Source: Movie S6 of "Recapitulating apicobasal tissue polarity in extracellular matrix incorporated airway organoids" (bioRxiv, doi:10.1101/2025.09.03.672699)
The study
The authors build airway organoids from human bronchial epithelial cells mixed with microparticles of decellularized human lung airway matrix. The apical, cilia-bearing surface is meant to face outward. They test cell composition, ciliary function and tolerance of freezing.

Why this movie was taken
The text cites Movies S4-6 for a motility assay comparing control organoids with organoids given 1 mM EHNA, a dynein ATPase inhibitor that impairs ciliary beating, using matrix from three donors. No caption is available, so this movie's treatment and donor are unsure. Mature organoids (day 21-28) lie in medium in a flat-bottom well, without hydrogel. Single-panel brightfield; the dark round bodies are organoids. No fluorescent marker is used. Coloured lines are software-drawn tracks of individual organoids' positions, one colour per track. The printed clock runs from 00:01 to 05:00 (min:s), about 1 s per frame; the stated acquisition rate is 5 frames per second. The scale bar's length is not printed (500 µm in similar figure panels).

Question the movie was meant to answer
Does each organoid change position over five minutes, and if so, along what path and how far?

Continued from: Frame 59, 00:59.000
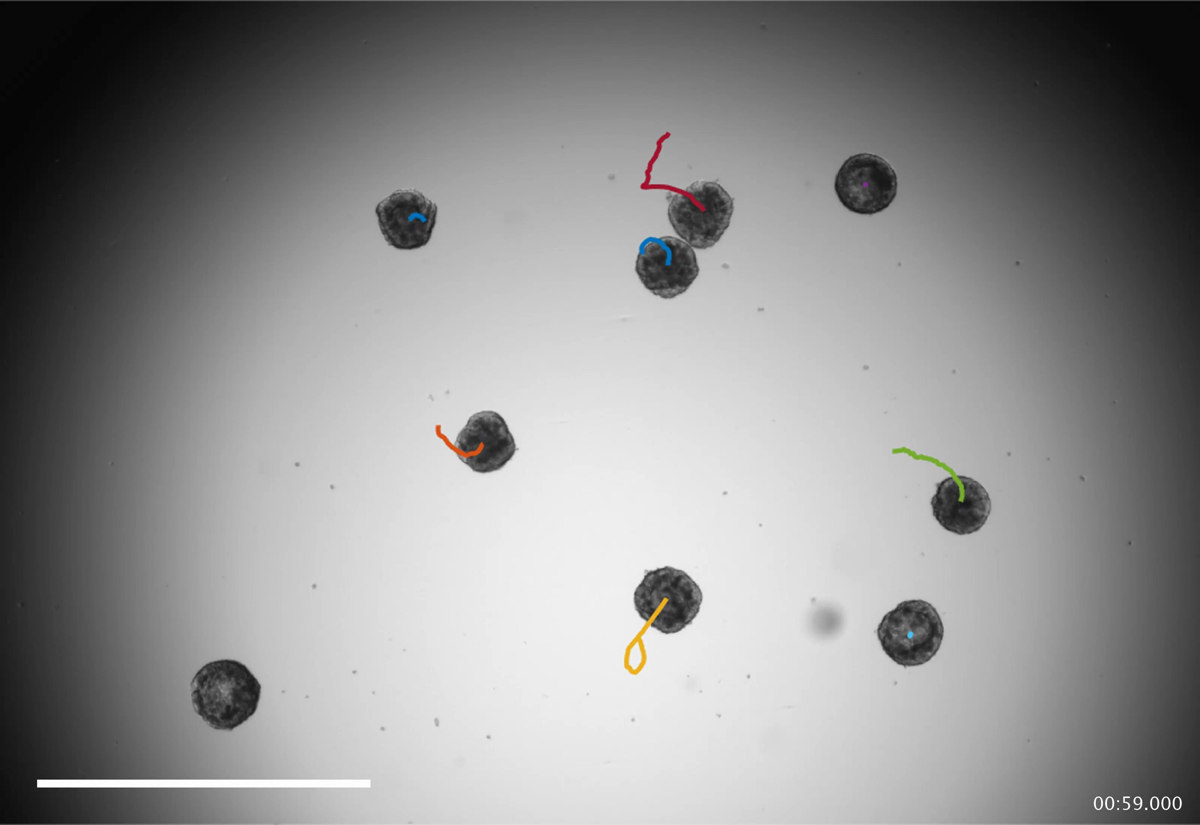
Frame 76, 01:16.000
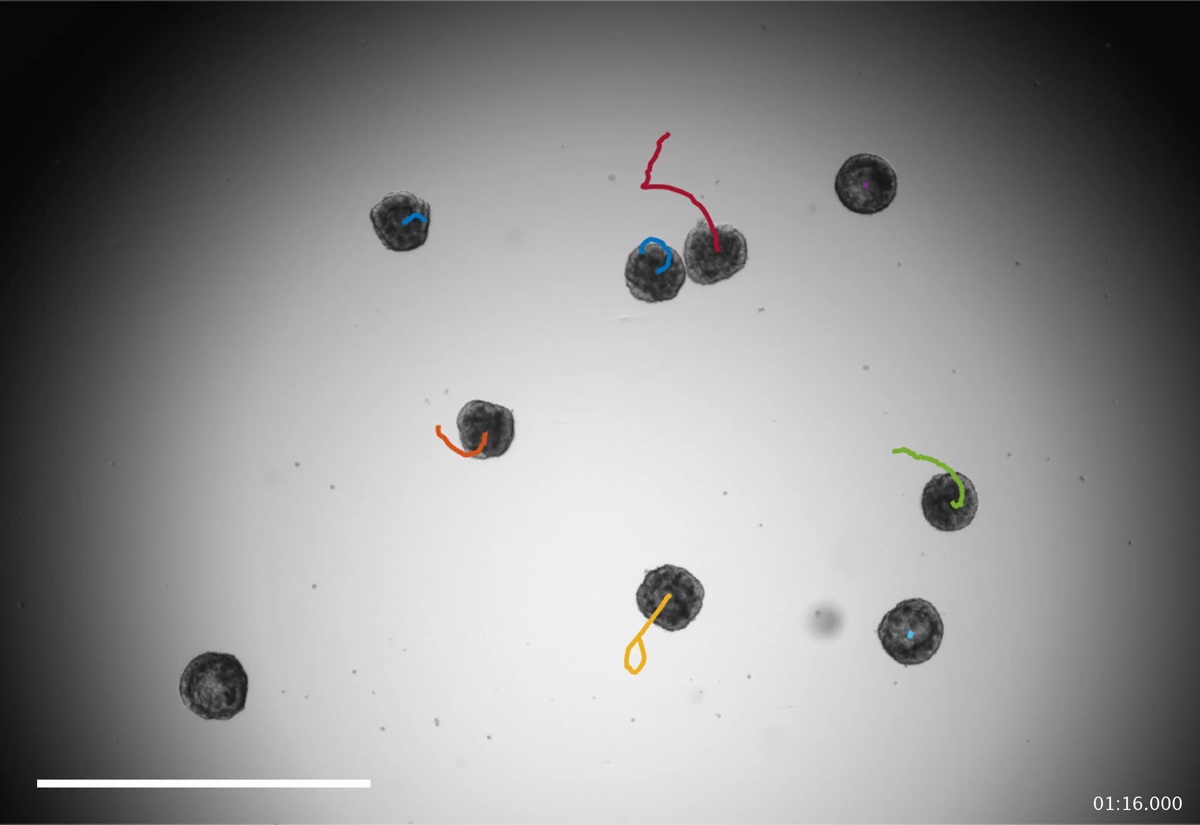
The ragged organoid and its neighbour continue to rotate as one body. The ragged one is carried about 60 µm in 17 seconds, near 3.7 µm/s, and the line between centres swings about 40°, while each body turns clockwise by 36–42°. Equal turning means the contact point stays fixed on both surfaces. The neighbour moves about 20 µm, now mostly sideways, its heading rotating with the doublet. Forces fixed in a turning pair explain this more simply than a moving push: uneven cilia on the two bodies would give the pair both a net thrust and a net torque.

The lower-middle organoid almost halts, shifting only about 5 µm after swimming at 4.5 µm/s. Its mottling barely reorients, so it has not simply traded thrust for visible spin. Sticking to the well, or thrust directed into the floor, is likelier than all its cilia stopping at once, but beating is not resolved.

The right-middle organoid hooks sharply backward at about 1 µm/s while its body keeps turning clockwise, faster than 3° per second. The left-middle one still turns counterclockwise and climbs at a similar speed, and the lower-left one creeps on as it spins. The upper-right and lower-right organoids stay parked.

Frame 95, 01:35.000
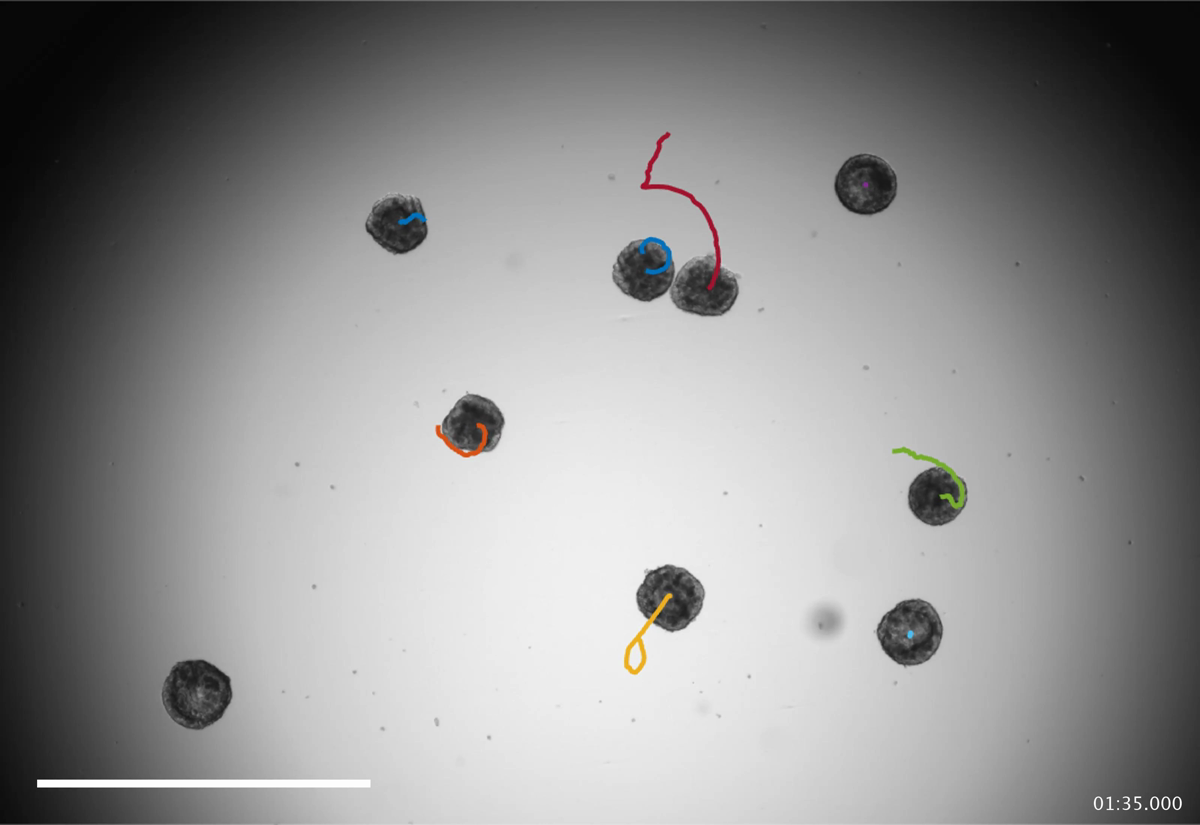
The coupled pair turns on, a little more slowly: the ragged organoid is carried about 55 µm in 19 seconds, near 3 µm/s, and the line between centres swings roughly 34°. Both bodies turn 32–34° clockwise with it, so the same faces remain in contact and the changed orientation of the ragged outline comes from this shared rotation. The neighbour moves about 18 µm, now slightly upward as well as sideways, following the doublet round.

The lower-middle organoid now sits still with unchanged mottling, yet its outline still trembles from second to second. The upper-right organoid's equally sharp edge hardly flickers, so camera shake is not the cause. The trembling suggests that some cilia still beat, which favours sticking or thrust into the floor over lost beating, although cilia are not resolved. The parked lower-right organoid trembles too, so the two parked organoids are not alike.

The left-middle organoid's path curls counterclockwise and the right-middle one's clockwise, both near 1 µm/s, each in the sense of its own body rotation. Opposite turns suggest that each organoid's own ciliary layout sets its steering, rather than one swirl of medium. The lower-left organoid moves outward at about 1.6 µm/s, still spinning counterclockwise.

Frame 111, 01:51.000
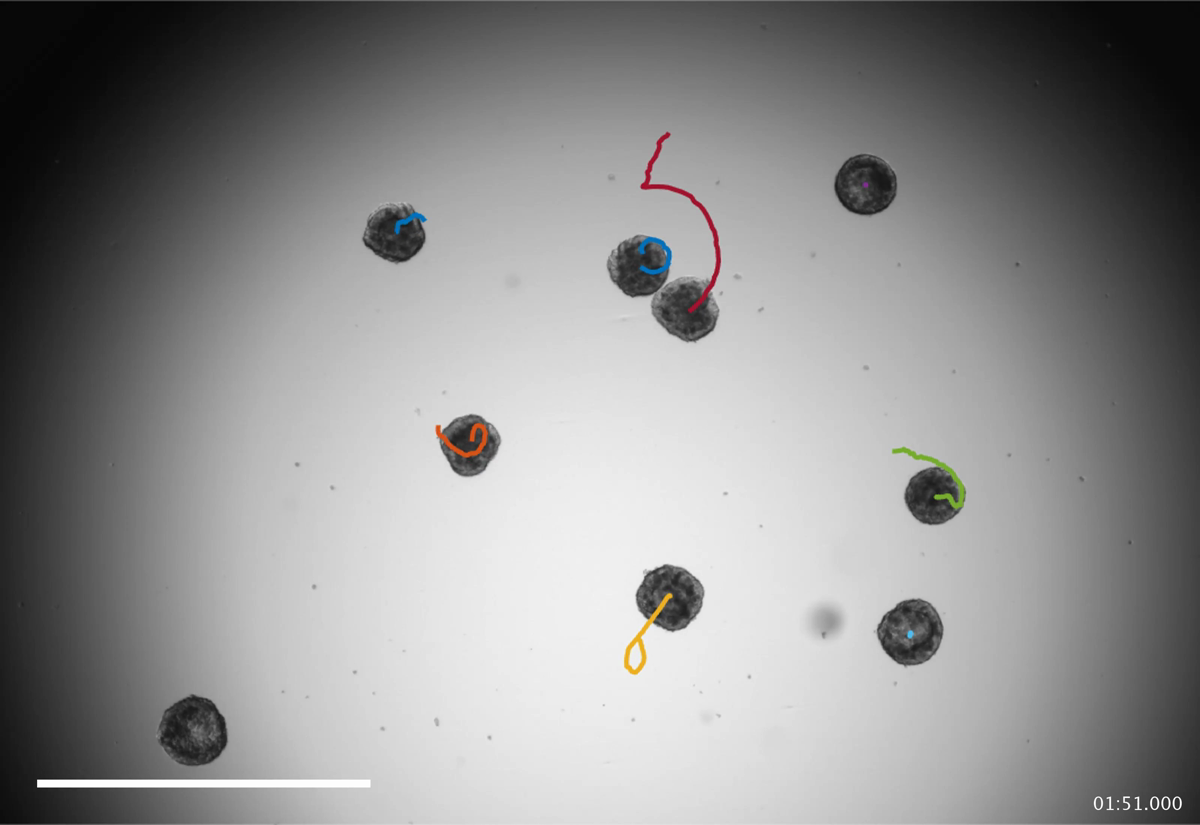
The lower-left organoid heads toward the bottom of the field again, moving about 56 µm and jumping to roughly 7 µm/s in the last three seconds, near its original pace. Since it slowed, its body has spun counterclockwise through almost a full turn, and its heading has gone round with it, so body and course have returned together to nearly their first orientation. This is strong support for thrust fixed in the epithelium. Why it swims fast in this orientation and spins slowly across the floor in others is less clear; a small tilt of the thrust toward the floor or local drag would fit.

The ragged organoid and its neighbour still turn as one, about 25° further with both bodies following; the ragged one is carried about 43 µm in 16 seconds at 2.7 µm/s and the neighbour about 10 µm.

The left-middle organoid rotates on counterclockwise and curls over into descent at nearly 2 µm/s, nearly closing a loop, as body-fixed thrust predicts. The upper-left one now drifts about 13 µm. The right-middle one stops travelling and spinning together near 01:40, as a body catching on the floor would, though a joint loss of beating is possible. The lower-middle and both parked organoids stay in place.

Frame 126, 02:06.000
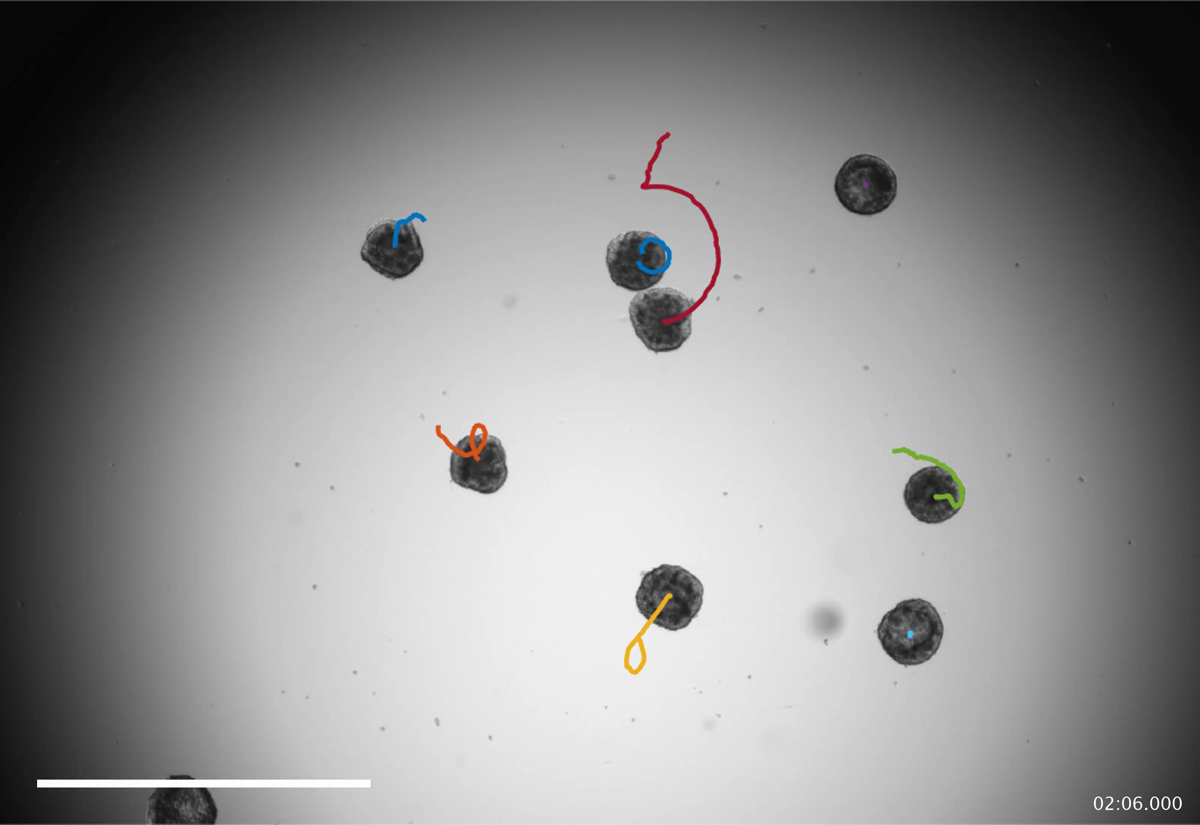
The left-middle organoid closes its loop, crossing its own track and swinging from downward to rightward as its indented outline keeps turning counterclockwise. It covers about 31 µm at 2 µm/s, so its steering has repeated a full turn, as thrust fixed in a rotating ciliated surface predicts.

The ragged organoid and its neighbour rotate about 25° further as a unit, both bodies turning with the line between them. The ragged one is carried at nearly 3 µm/s and the neighbour rises about 8–10 µm.

The lower-left organoid holds about 8 µm/s for most of these 15 seconds and is leaving the field, so its regained thrust is lasting but its path is cut.

The upper-left organoid descends about 25 µm without turning, but a hazy, probably suspended particle beside it drifts about the same distance the same way. Local flow, from cilia or convection, may therefore carry it; stationary specks, probably stuck to the well, would not report such flow. The right-middle organoid has stopped, yet its outline flickers strongly from second to second, so it is probably held or badly aimed rather than inactive. The lower-middle and two parked organoids stay in place.

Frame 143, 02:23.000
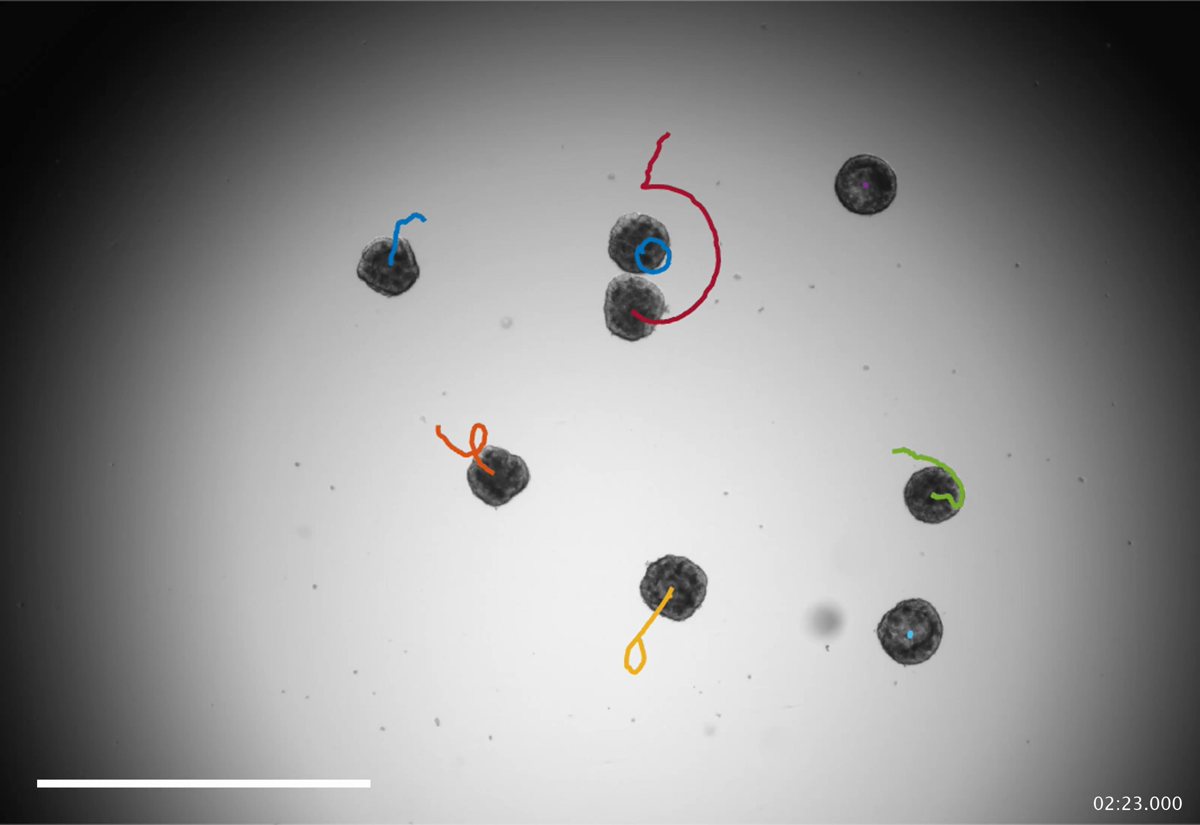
The lower-middle organoid suddenly swims again after more than a minute almost still: it covers about 13 µm in the last three seconds, near its former 4.5 µm/s and on much the same heading, its body having pivoted only about 10–15° counterclockwise in place. Its cilia therefore probably never lost capacity; release from the well, or a tilt that re-aims thrust away from the floor, fits this abrupt restart better than gradual recovery of beating.

The ragged organoid and its neighbour rotate nearly 30° further as one body, bringing the ragged one directly beneath its neighbour at 2.5 µm/s. The neighbour rises about 25 µm and completes its small ring. A rigid pair turning about a point close to the neighbour explains both tracks: a small ring for the inner body and a wide arc for the outer one. Neither has to slide around the other, and no separate push is needed.

The left-middle organoid still rotates as it travels at 2 µm/s. The upper-left one descends about 27 µm, again alongside a hazy particle, strengthening the case for local flow. The lower-left organoid has left the field; the right-middle and parked ones barely move.

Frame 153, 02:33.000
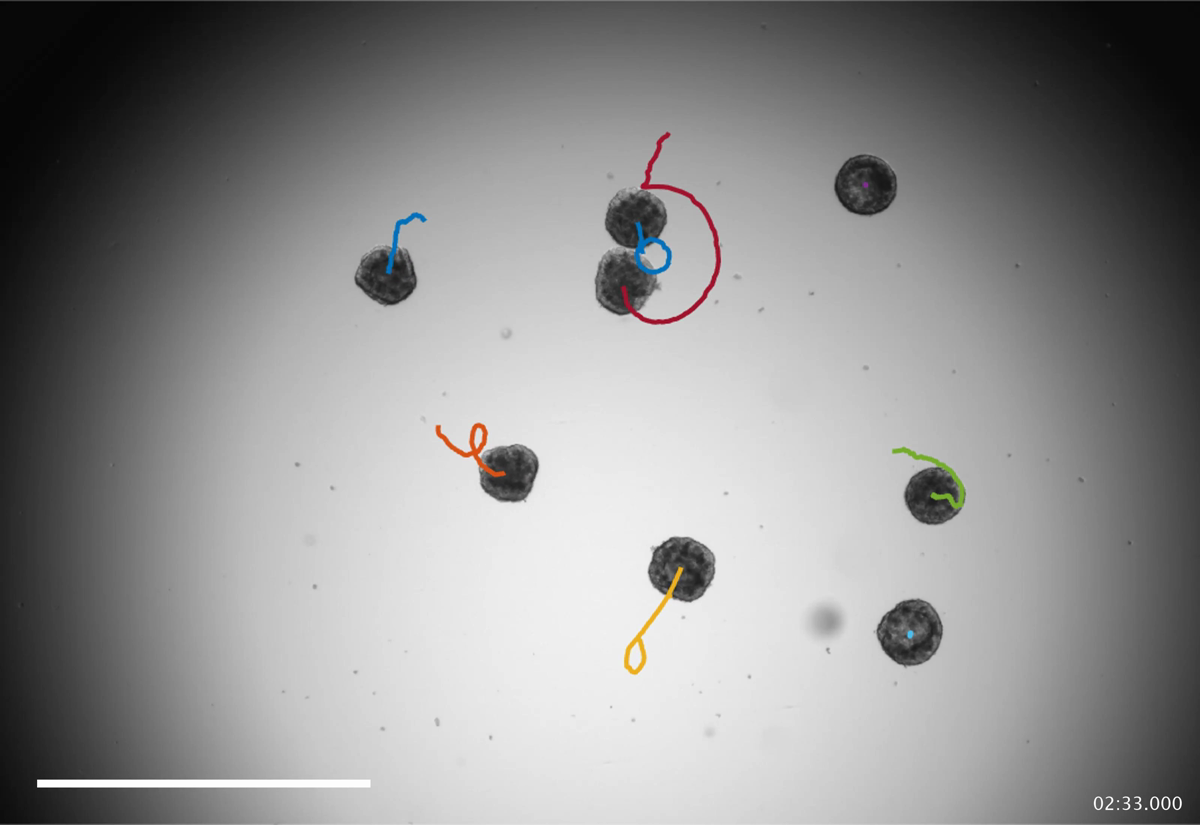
The ragged organoid and its neighbour largely stop turning and travel as a pair. Over ten seconds the ragged one moves up about 41 µm and the neighbour about 38 µm, near 4 µm/s, while the line between centres swings only about 6° and both bodies turn about as little. The doublet swims faster, up from about 2 µm/s, as its rotation falls from nearly 2° to about 0.6° per second. A coupled body whose cilia push more through its centre would gain travel as it loses torque, as the lower-left organoid's slow spin and fast straight runs also suggest. Which of the two supplies the thrust cannot be told while they move as one.

The lower-middle organoid swims for about five seconds at 4.5 µm/s, then slows almost to a halt. This stop-and-go pattern again favours intermittent sticking or tilting over lost beating.

The left-middle organoid advances about 19 µm, still turning counterclockwise. The upper-left one and a hazy particle both descend 16–18 µm while the pair rises, so flow there is local, possibly backflow from ciliary pumping. The right-middle and parked organoids stay put.

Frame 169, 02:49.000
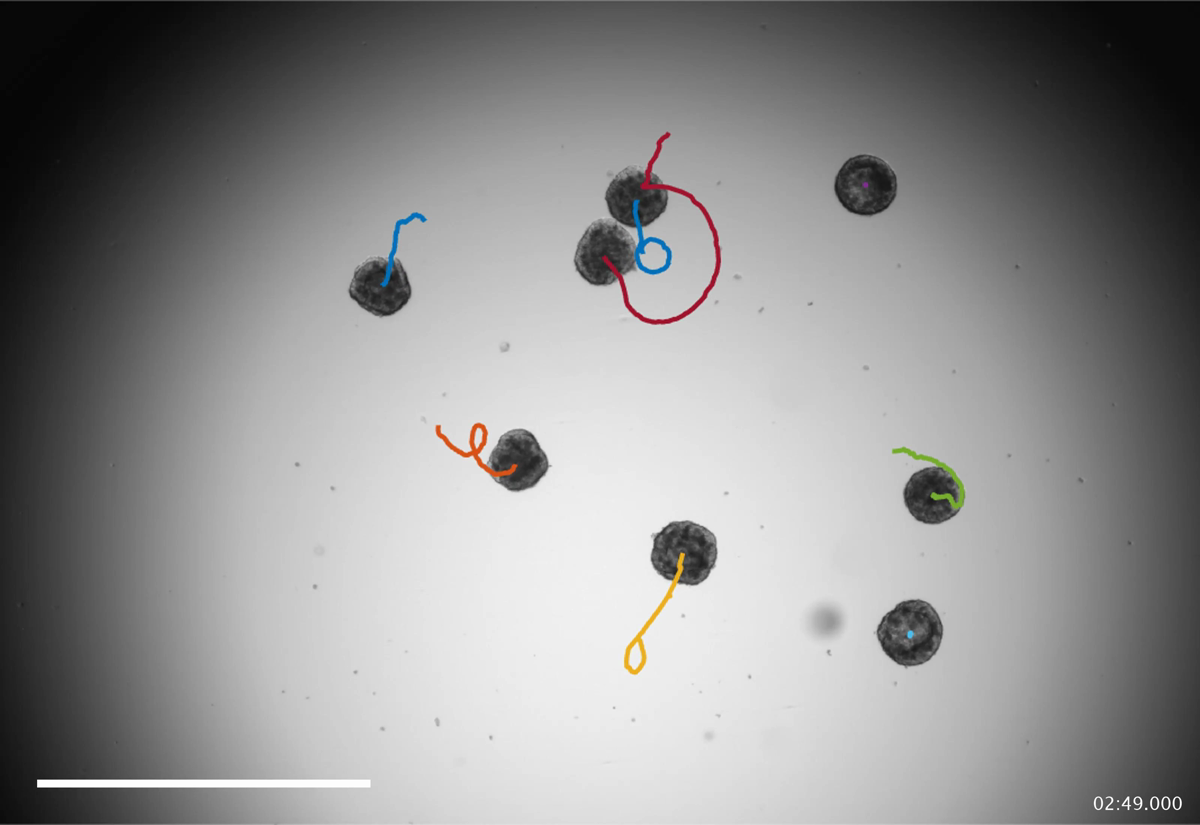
The doublet turns again, so its straight run was brief. The ragged organoid covers about 55 µm in 16 seconds and the line between centres swings roughly 19° further, with both bodies turning about 18°, while the neighbour rises about 30 µm. The pair slows from over 4 to about 2 µm/s as its rotation resumes at about 1.2° per second. The two organoids are still locked, since their faces stay opposed; the neighbour slows because the pair has turned part of its drive back into rotation, not because the ragged one has slipped off-axis. A change in tilt against the floor could cause this without any change in beating.

The lower-middle organoid stays still for about nine seconds, then swims at about 3 µm/s on a steeper heading. This second restart again favours intermittent tilting or sticking, with preserved ciliary capacity. The left-middle one turns counterclockwise and bends upward at 1.4 µm/s.

The upper-left organoid and a nearby hazy particle both descend 18–20 µm, slower than before; slowing together strengthens the case for carriage by local flow. The right-middle and parked organoids stay put.

